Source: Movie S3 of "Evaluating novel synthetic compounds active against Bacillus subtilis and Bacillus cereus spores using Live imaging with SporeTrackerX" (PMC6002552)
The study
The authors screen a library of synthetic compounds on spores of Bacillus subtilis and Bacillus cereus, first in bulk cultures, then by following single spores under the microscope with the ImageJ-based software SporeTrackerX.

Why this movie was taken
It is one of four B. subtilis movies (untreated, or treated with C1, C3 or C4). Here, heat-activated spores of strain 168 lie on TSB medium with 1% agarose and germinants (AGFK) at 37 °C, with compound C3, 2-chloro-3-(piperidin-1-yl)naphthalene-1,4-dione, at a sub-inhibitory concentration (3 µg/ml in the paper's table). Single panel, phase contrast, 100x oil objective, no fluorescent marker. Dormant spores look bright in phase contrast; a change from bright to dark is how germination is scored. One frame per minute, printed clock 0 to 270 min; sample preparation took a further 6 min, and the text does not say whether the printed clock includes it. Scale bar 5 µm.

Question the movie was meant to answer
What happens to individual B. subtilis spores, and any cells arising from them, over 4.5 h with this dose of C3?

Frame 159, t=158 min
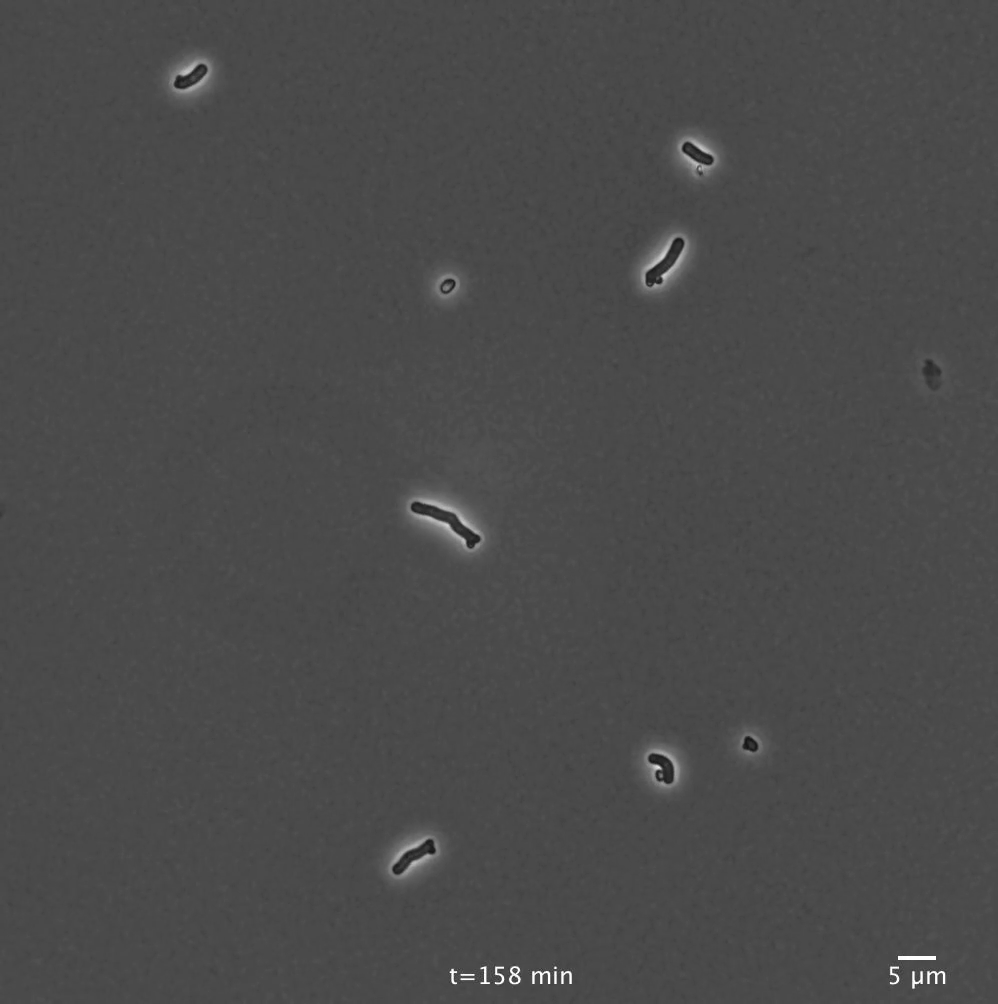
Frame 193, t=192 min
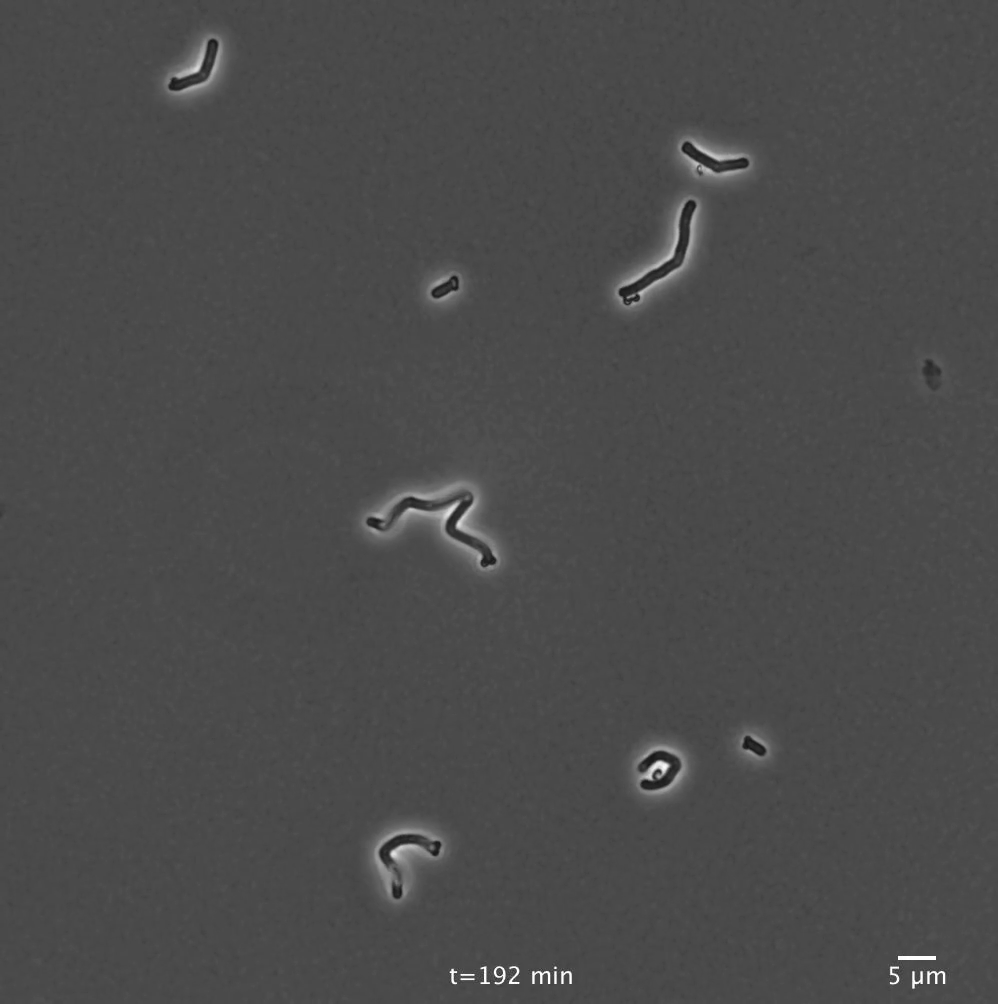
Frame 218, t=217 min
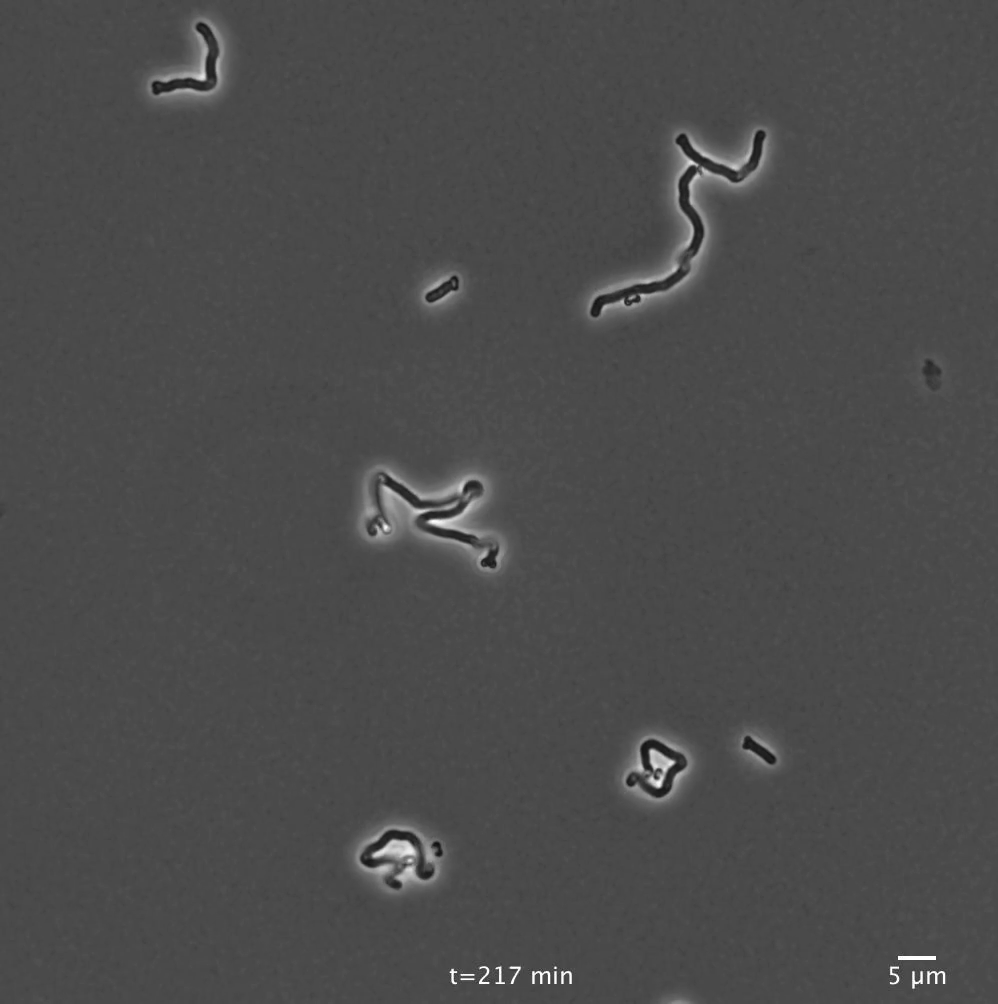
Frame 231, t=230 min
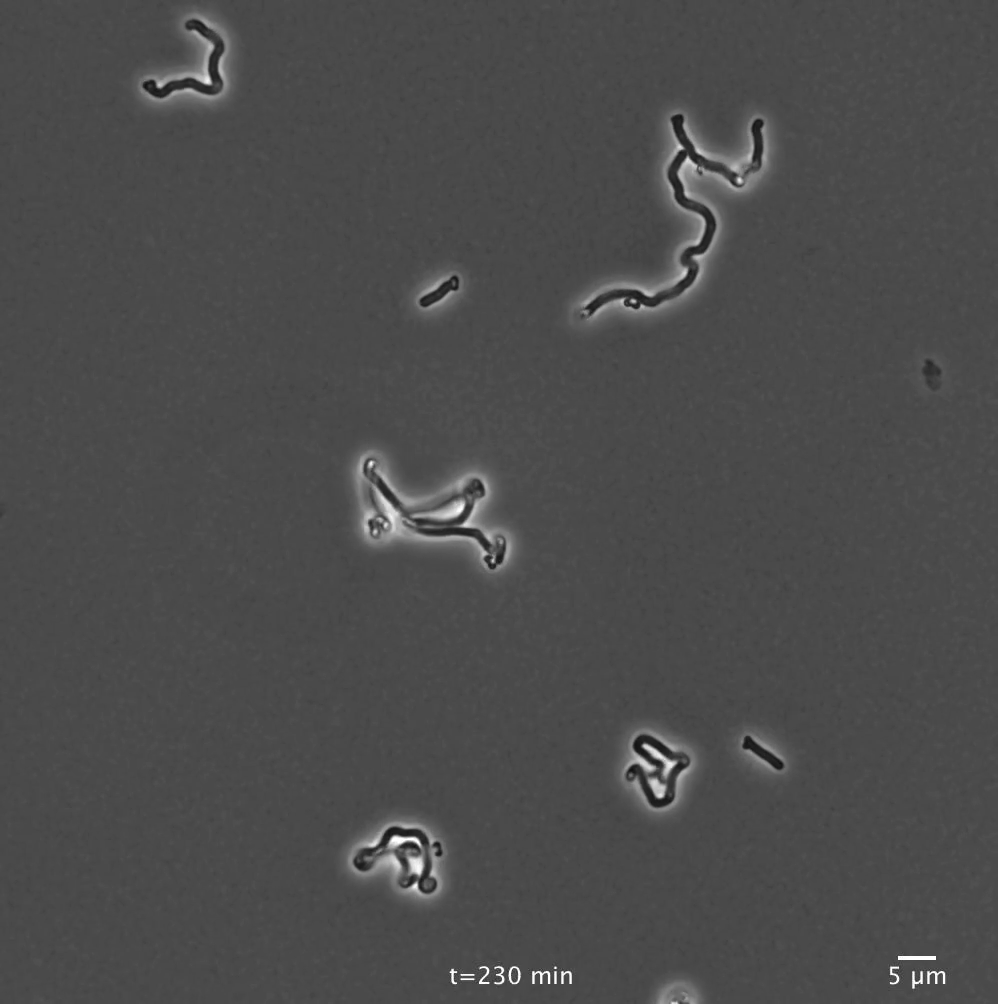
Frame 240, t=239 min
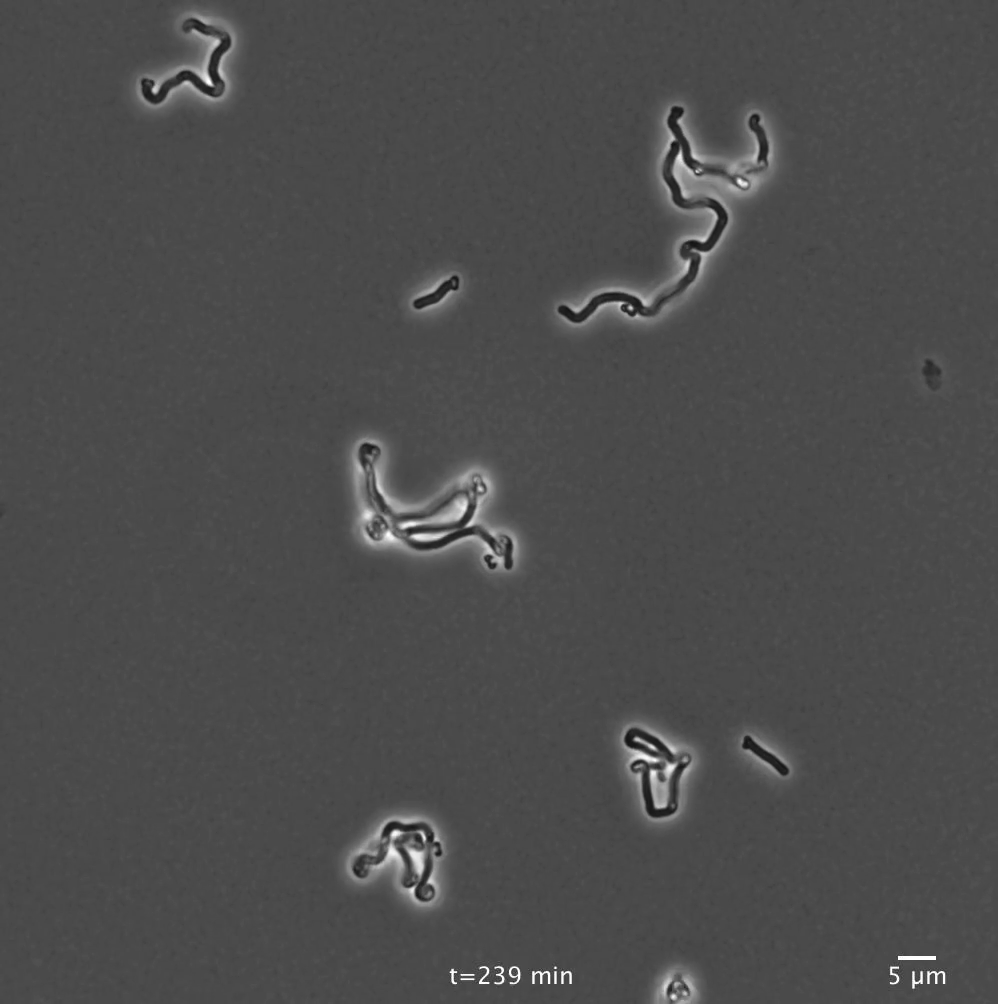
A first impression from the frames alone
Long folded filaments without proven daughter separation while elongation continues. Seen: lineages elongate to tens of micrometres as continuous folded filaments, with no unambiguous parting by frame 271. The notes report that untreated filaments of about 30 µm gapped and separated and that the field ended as short rods. Inference: C3 may delay septation, delay daughter separation by wall hydrolases, or act through redox or DNA stress that holds back division. The filaments keep growing, so division or separation may be more sensitive to this dose than elongation. Established: chaining without drug is also common in B. subtilis on rich solid medium.

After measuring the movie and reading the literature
Drug-treated bacteria grow long without visibly splitting
With a low dose of compound C3, bacteria growing out of spores lengthen into folded threads and none of the six early ones clearly splits, as the source paper already reports; the film cannot show whether cells inside the threads have stopped dividing or only stay joined.

Two tests that the claim needs cannot be run on this film: whether septa stand inside the threads, and whether the late threads are still unbroken. With that said first, the first reader's observation is right in outline. With a low dose of C3, none of six early lineages shows a clear free daughter by the last frame (0 of 6; checks and the supplied sheets).

The leading lineage grows from 9 um at frame 159 to 39 um at frame 218, and its visible stretches sum to about 133 um at frame 271. The second grows from 12 to 44 um between frames 186 and 240. Later both fold out of the focal plane, and a hidden break in the second is possible from about frame 254.

The fair comparison is by length. Of three untreated filaments followed closely, two part at roughly 26-50 um, and one is still in line at 58 um or more. By that measure only one of six C3 lineages, the leader, is clearly overdue, and only by total length. C1 and C4 filaments of 31-36 um also show no clear parting. What sets C3 apart in this set is strong folding and early widening, 1.12 um falling to 0.94 against 0.86-0.89 untreated in the lineage measured, with growth only mildly slowed, about 32 against 26.6 min area doubling in clean tracks.

The inference that parting is more sensitive than elongation is therefore only partly supported, and the cause is untested. One C1 filament gives a warning: it looked continuous, then about half of it lost its contents while the rest stayed dark, so a septum was probably already closed. A smooth thread in phase contrast can be a chain of cells.

The finding is in the source paper. Its text says C3 cells were wider, showed no visible division and curled, and Figure 8 shows it beside dividing untreated cells. Figures 3, 5 and 6 cover outgrowth, germination and timing, not division. The same group earlier saw undrugged B. subtilis grow as filaments without clear division on rich solid medium, and FtsZ inhibitors are known to give long undivided cells. A lead, no more, is that other 2-aminonaphthoquinones inhibit the wall regulator WalK.

I score it low: published, mechanism open, one field, one informative lineage. What I add is only the length-matched caution. A membrane stain with FtsZ-GFP would decide it.

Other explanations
1. Ordinary chaining plus late start and slower growth as the whole story (0.3). For: same group saw filaments without clear division in undiluted complex solid medium with no drug; untreated J filament at >=58 um; C1/C4 filaments. Against: the C3 leader lineage total of 133 um with no readable rods.
2. Parting happens but is hidden in out-of-plane knots (0.3, overlaps others). For: bright dots, gaps and knots. Against: no free daughter slides away, unlike untreated.
3. Septation delayed or blocked, FtsZ or SOS type (0.25). For: FtsZ inhibitors give long undivided B. subtilis. Against: no septum, DNA or reporter readout; widening and folding are not obviously explained (inference).
4. Septa form but daughter separation is impaired (0.25). For: some 2-aminonaphthoquinones inhibit WalK and induce iseA in B. subtilis; sharp hinge-like corners. Against: corners are not proven septa; C3 was not shown to be one of those compounds.
Rivals overlap, so they need not sum to 1.

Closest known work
PMC6002552 (opened): same movie, same finding; nearest known. What is left as new is only the length-matched caution and measurements.
PMC3607599 (opened in passages): untreated B. subtilis filaments without clear division on rich solid medium; no drug.
PMC5045927 (opened in passages): FtsZ inhibitors give long undivided B. subtilis, membrane stain used to exclude chaining; other compounds.
PMC11284088 (opened in passages): 2-aminonaphthoquinones inhibit WalK in B. subtilis; same class, no filament morphology in passages read, C3 not shown to be included.
PMC6582257 (opened in passages): dihydroxynaphthyl ketones inhibit FtsZ assembly; not a naphthoquinone.

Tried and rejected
Whole-field threshold and skeleton lengths: broke at defocused knots, replaced by waypoint tracing. Septum peak detection: finds strong untreated notches, also marks weak texture there, and gives many peaks in C3 from texture and defocus; not used. Area tracking: C3 tracks at 64, 94 and 118 min and failed fits set aside because of crossing, defocus or late bursting; the raw C3 median of all fitted tracks was 32.5. 'All six lineages' as evidence: rejected, 1 of 6 is long enough. Denser late frames to settle continuity: did not settle it. Searches for C3 acting on B. subtilis division: no direct study found.

